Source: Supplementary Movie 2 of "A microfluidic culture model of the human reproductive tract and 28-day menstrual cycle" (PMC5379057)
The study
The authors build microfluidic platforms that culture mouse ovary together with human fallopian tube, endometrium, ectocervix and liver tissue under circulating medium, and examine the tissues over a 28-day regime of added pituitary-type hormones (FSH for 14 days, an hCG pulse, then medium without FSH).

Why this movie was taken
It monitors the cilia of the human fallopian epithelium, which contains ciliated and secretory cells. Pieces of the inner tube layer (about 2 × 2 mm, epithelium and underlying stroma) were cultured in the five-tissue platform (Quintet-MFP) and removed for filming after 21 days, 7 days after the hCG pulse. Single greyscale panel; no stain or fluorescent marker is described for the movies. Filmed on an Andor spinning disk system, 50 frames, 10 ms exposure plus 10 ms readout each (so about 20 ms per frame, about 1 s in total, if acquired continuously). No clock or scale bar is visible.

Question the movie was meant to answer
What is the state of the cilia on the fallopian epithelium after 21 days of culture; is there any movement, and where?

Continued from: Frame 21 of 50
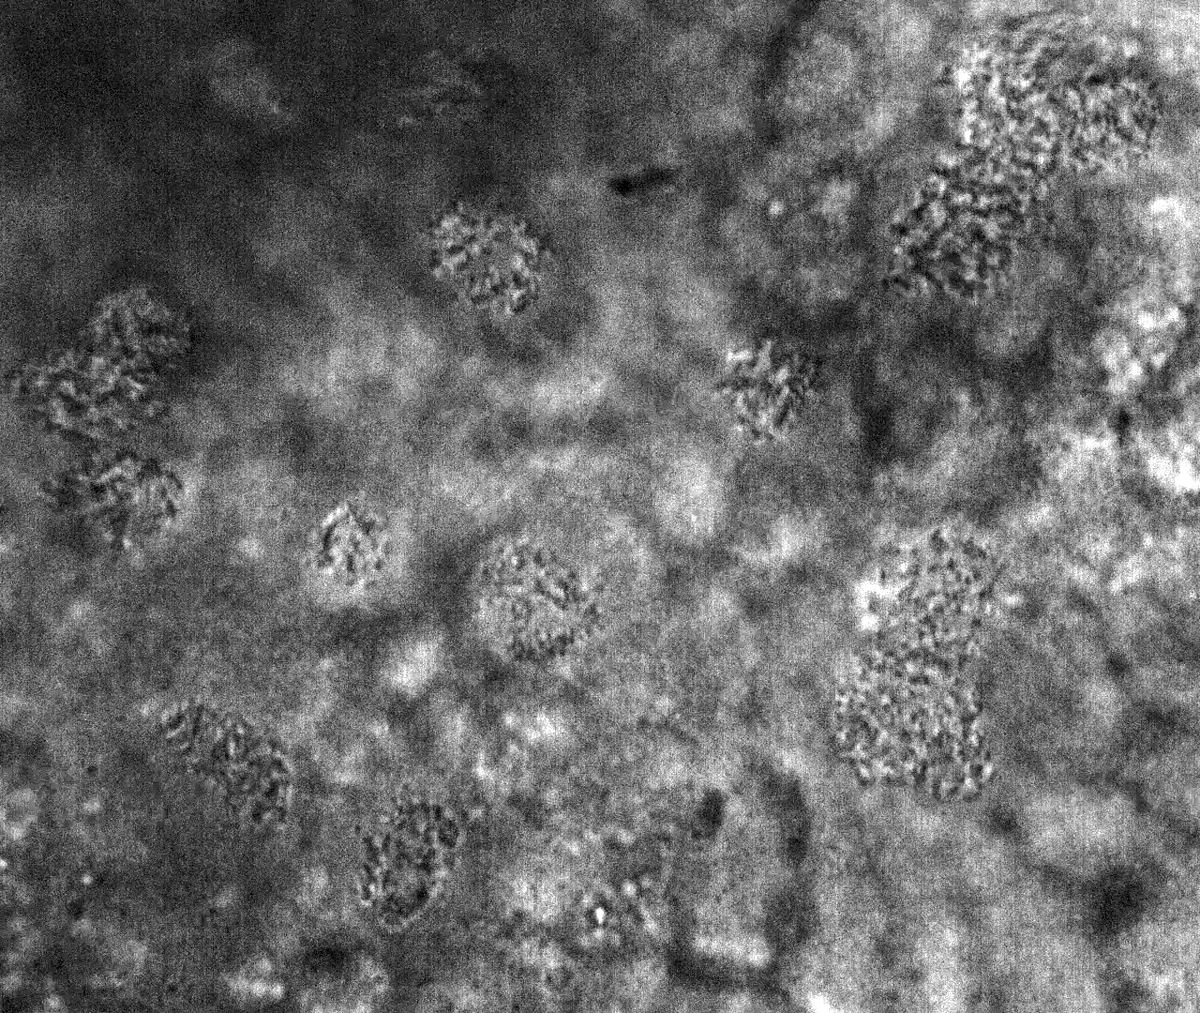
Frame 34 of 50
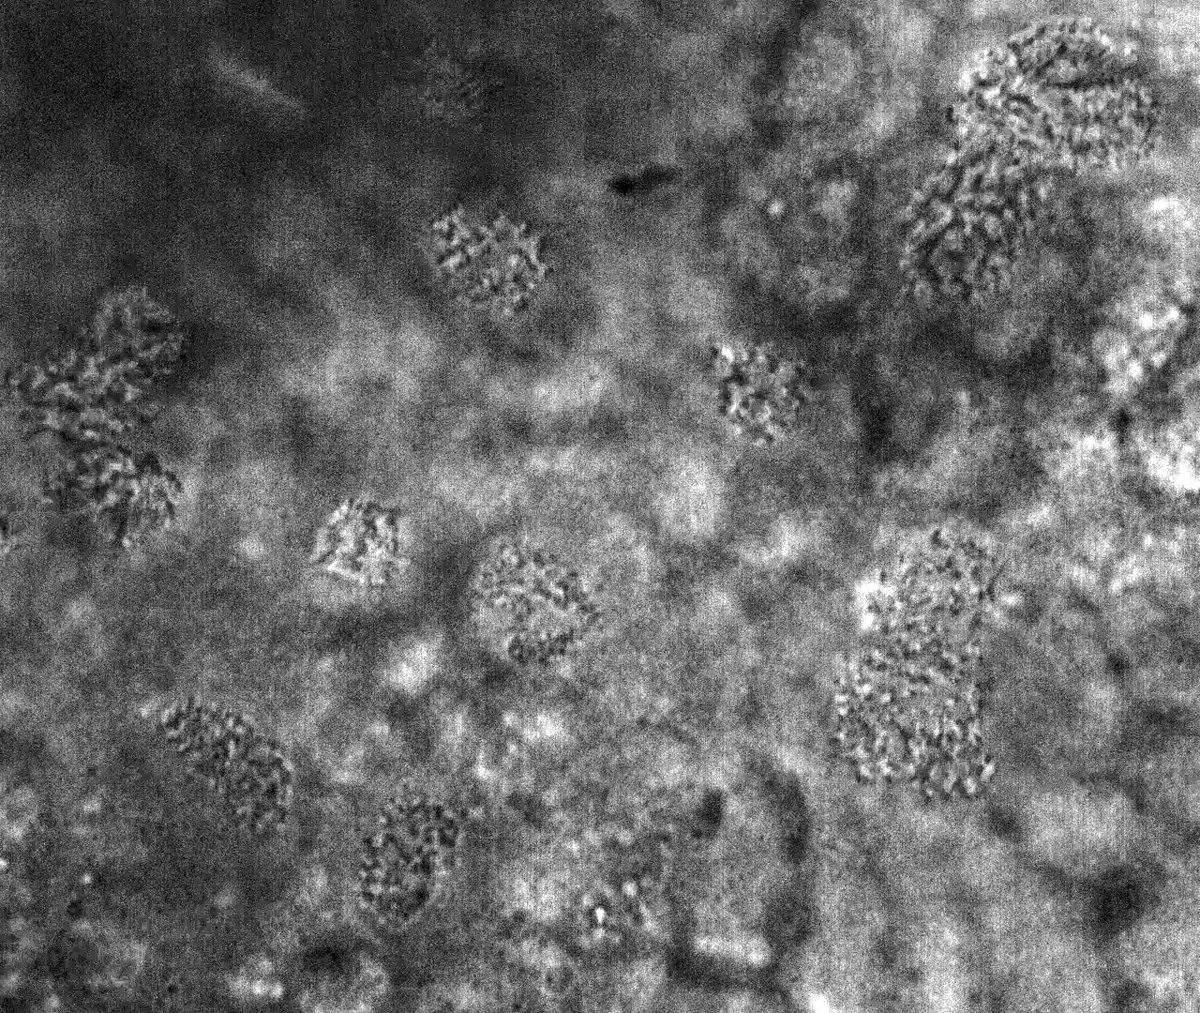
The beating repeats in almost the same form. In the three-lobed cluster, cilia of the long-shafted lobe again lean away as long parallel shafts, then withdraw mainly within about 60 ms. The middle and compact lobes spread fringed shafts toward the edge of the view and roughly hold them, as they did near frame 20. This second return keeps the interval at about 14 frames, or 3.5 Hz, and such regularity is what a self-sustained dynein-driven beat should give.

The neighbouring single tuft swings toward the cluster, reverses, and by the last steps leans away again, as it did some 20 frames earlier. Its cycle is thus near 0.39 s, or 2.5 Hz, clearly slower than the cluster beside it. In the large pair, cilia of the inner tuft lie in aligned lines again, while those of the outer tuft curve around a gap. Neighbours beating at different rates cannot simply be following one current.

The two-lobed cluster and the granular single tufts keep their outlines but go on shifting grain by grain. In the granular tufts these shifts recur about every quarter of a second, so weak-looking but live motility is the best reading there.

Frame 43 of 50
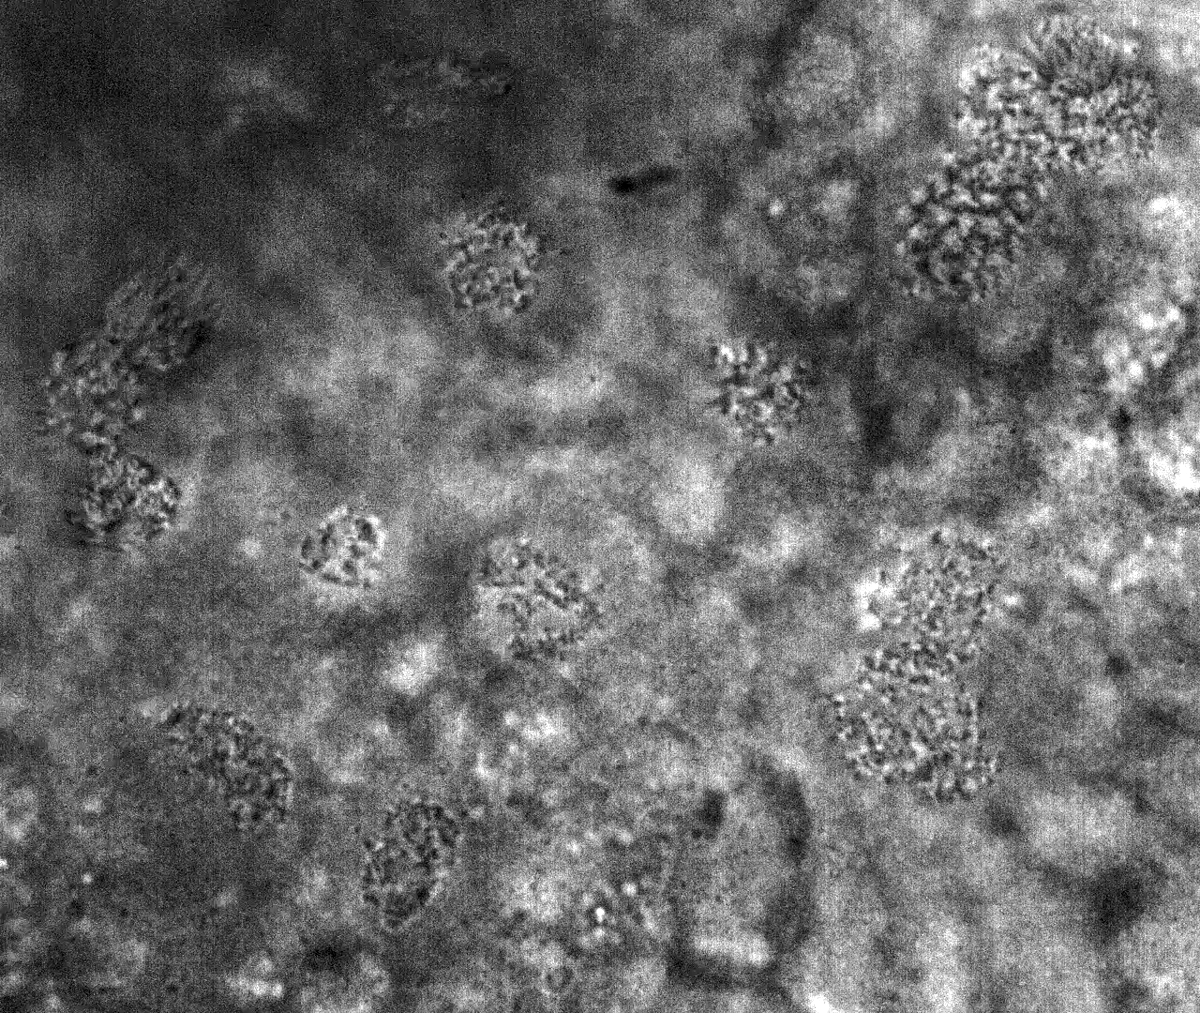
The active ciliated cells are still beating after nearly 0.9 s. In the three-lobed cluster, the cilia have left the edge-facing posture of frame 34 and lean back across the epithelium as long parallel shafts, as at frame 13. They hold this lean for about 80 ms, then the middle lobe turns grainy and loosens toward the edge of the view while the long-shafted lobe still leans. The middle lobe has turned roughly 35 ms ahead of its neighbour in each cycle so far. A shared rate with a steady lag suggests the lobes are coupled, perhaps a local metachronal arrangement, though two or three cells cannot show a travelling wave. Because cilia linger at both ends of the swing, a slower phase alone cannot identify the recovery stroke.

The outer tuft of the large pair fans its shafts outward while the adjoining inner tuft looks grainy, and the faint tuft fades after appearing broader, probably as its cilia change angle.

The two-lobed cluster opens slightly between its lobes, and the granular single tufts continue their small, repeating grain shifts. Low-amplitude or end-on beating fits these cells better than arrest.

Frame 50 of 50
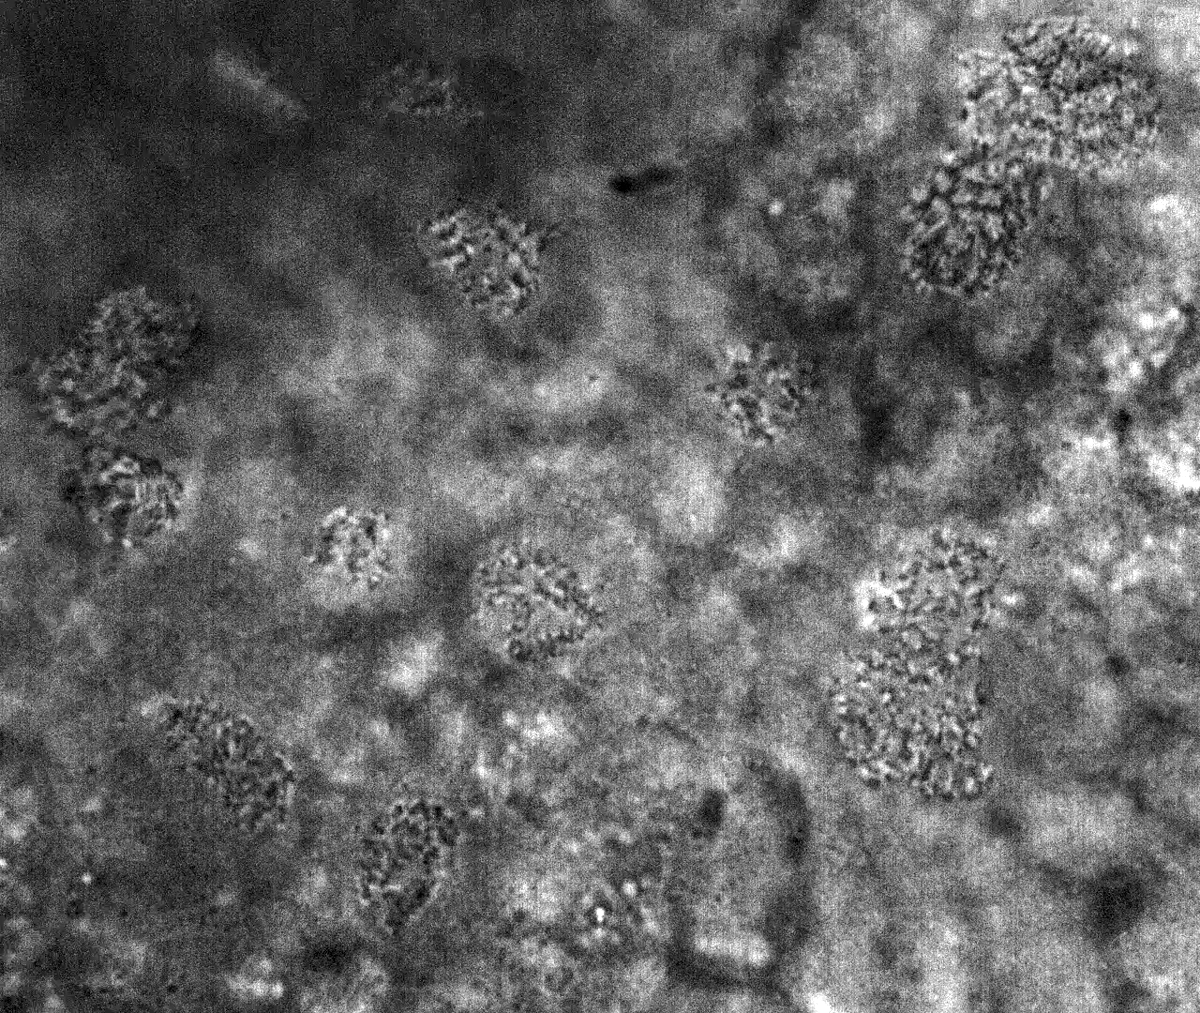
The three-lobed cluster repeats its stroke. Its cilia give up the long lean across the epithelium, the long-shafted lobe turns grainy, and the middle lobe sweeps toward the edge of the view, holds fringed shafts there for a few steps, then starts to draw in. This visit comes about 14 frames, or 0.28 s, after the last, which keeps the rate near 3.5 Hz; the value assumes about 20 ms per frame.

The inner tuft of the large pair leans over and regroups into curved lines at its faster rate of about 6 Hz. The neighbouring single tuft lingers at the cluster-facing end of its slower swing, near 2.5 Hz, then starts back in the last steps. These separate rates fit cells that each pace their own beat, with no tissue-wide wave evident.

The granular single tufts and the two-lobed cluster still show only small grain shifts, which recur in the granular tufts and argue for beating with little visible swing. After 21 days, then, dynein-driven motility probably survives in nearly all the ciliary tufts in view, with uneven rate and visible amplitude; the movie cannot show whether hormones, damage, viewing angle or maturation explain the unevenness, or whether fluid is transported.

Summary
The fallopian epithelium carries separate multiciliated cells whose cilia bend when ATP-fuelled dynein slides their microtubule doublets. In the tube, such strokes move fluid and help carry the egg. Here the tufts move throughout about 1 s, while the ground between them stays still.

Each group of cilia keeps its own time. All three lobes of the three-lobed cluster cycle every 14 frames (0.28 s, about 3.5 Hz): they lean across the epithelium near frames 1, 13, 27 and 41 and face the edge of the view near frames 6, 20, 34 and 48. The neighbouring single tuft cycles every 20 frames (0.39 s, 2.5 Hz). In the large pair across the epithelium, the inner tuft beats near 6 Hz and the adjoining outer margin near 3 Hz; the small tuft beside them beats near 5.5 Hz. The granular single tufts repeat small shifts at roughly 4 Hz, and the two-lobed cluster moves less regularly. All rates assume 20 ms per frame.

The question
Answered for this field. After 21 days, the epithelium retains ciliated cells, and nearly every tuft in view moves. Movement is confined to the tufts. Repeated cycles at different rates, over still ground, make active beating much likelier than drift or a shared current. Visible amplitude is uneven: swings are wide in the three-lobed cluster and the faint tuft, and small in the granular tufts and two-lobed cluster. Small swings could mean weak strokes or cilia seen end-on, but not general arrest. Most rates lie below the 5.3 to 5.8 Hz reported for tubes without endometriosis (PMC5948789); the filming temperature is not known. The paper's day-14 movie shows tufts beating at about 3 to 5.5 Hz, so there is no clear slowing by day 21, though one field at each time cannot prove it. Without untreated tissue, the movie cannot show whether culture or hormones changed motility, or whether fluid is transported.

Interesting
1. Lobes of the three-lobed cluster share one rate, and the middle lobe leads the long-shafted lobe by about 35 ms each cycle, whereas the adjoining tufts of the large pair beat at about 6 and 3 Hz. Contact alone therefore does not lock neighbours together; different intrinsic rates, from ATP or calcium state, could exceed the coupling. Confidence is good for the rates, moderate for coupling. Longer, faster recordings at controlled temperature with calcium imaging would test it.

2. Most clearly moving tufts swing along roughly similar axes, although they differ in phase and rate. This could mean the epithelium keeps its planar polarity in culture. Confidence is low to moderate, since an axis does not give the power-stroke direction and some tufts deviate. Basal-foot orientation and bead flow over the same cells would test it.

3. Ciliated tufts are scattered across wide, smooth ground. This could reflect partial deciliation, which progesterone drives in the luteal phase of primates (PMC9100958), the tube region sampled, or culture loss. Confidence is low, because out-of-focus tufts may be hidden. Acetylated-tubulin, FOXJ1 and PAX8 staining on days 0, 14 and 21, with and without hCG, would test this.

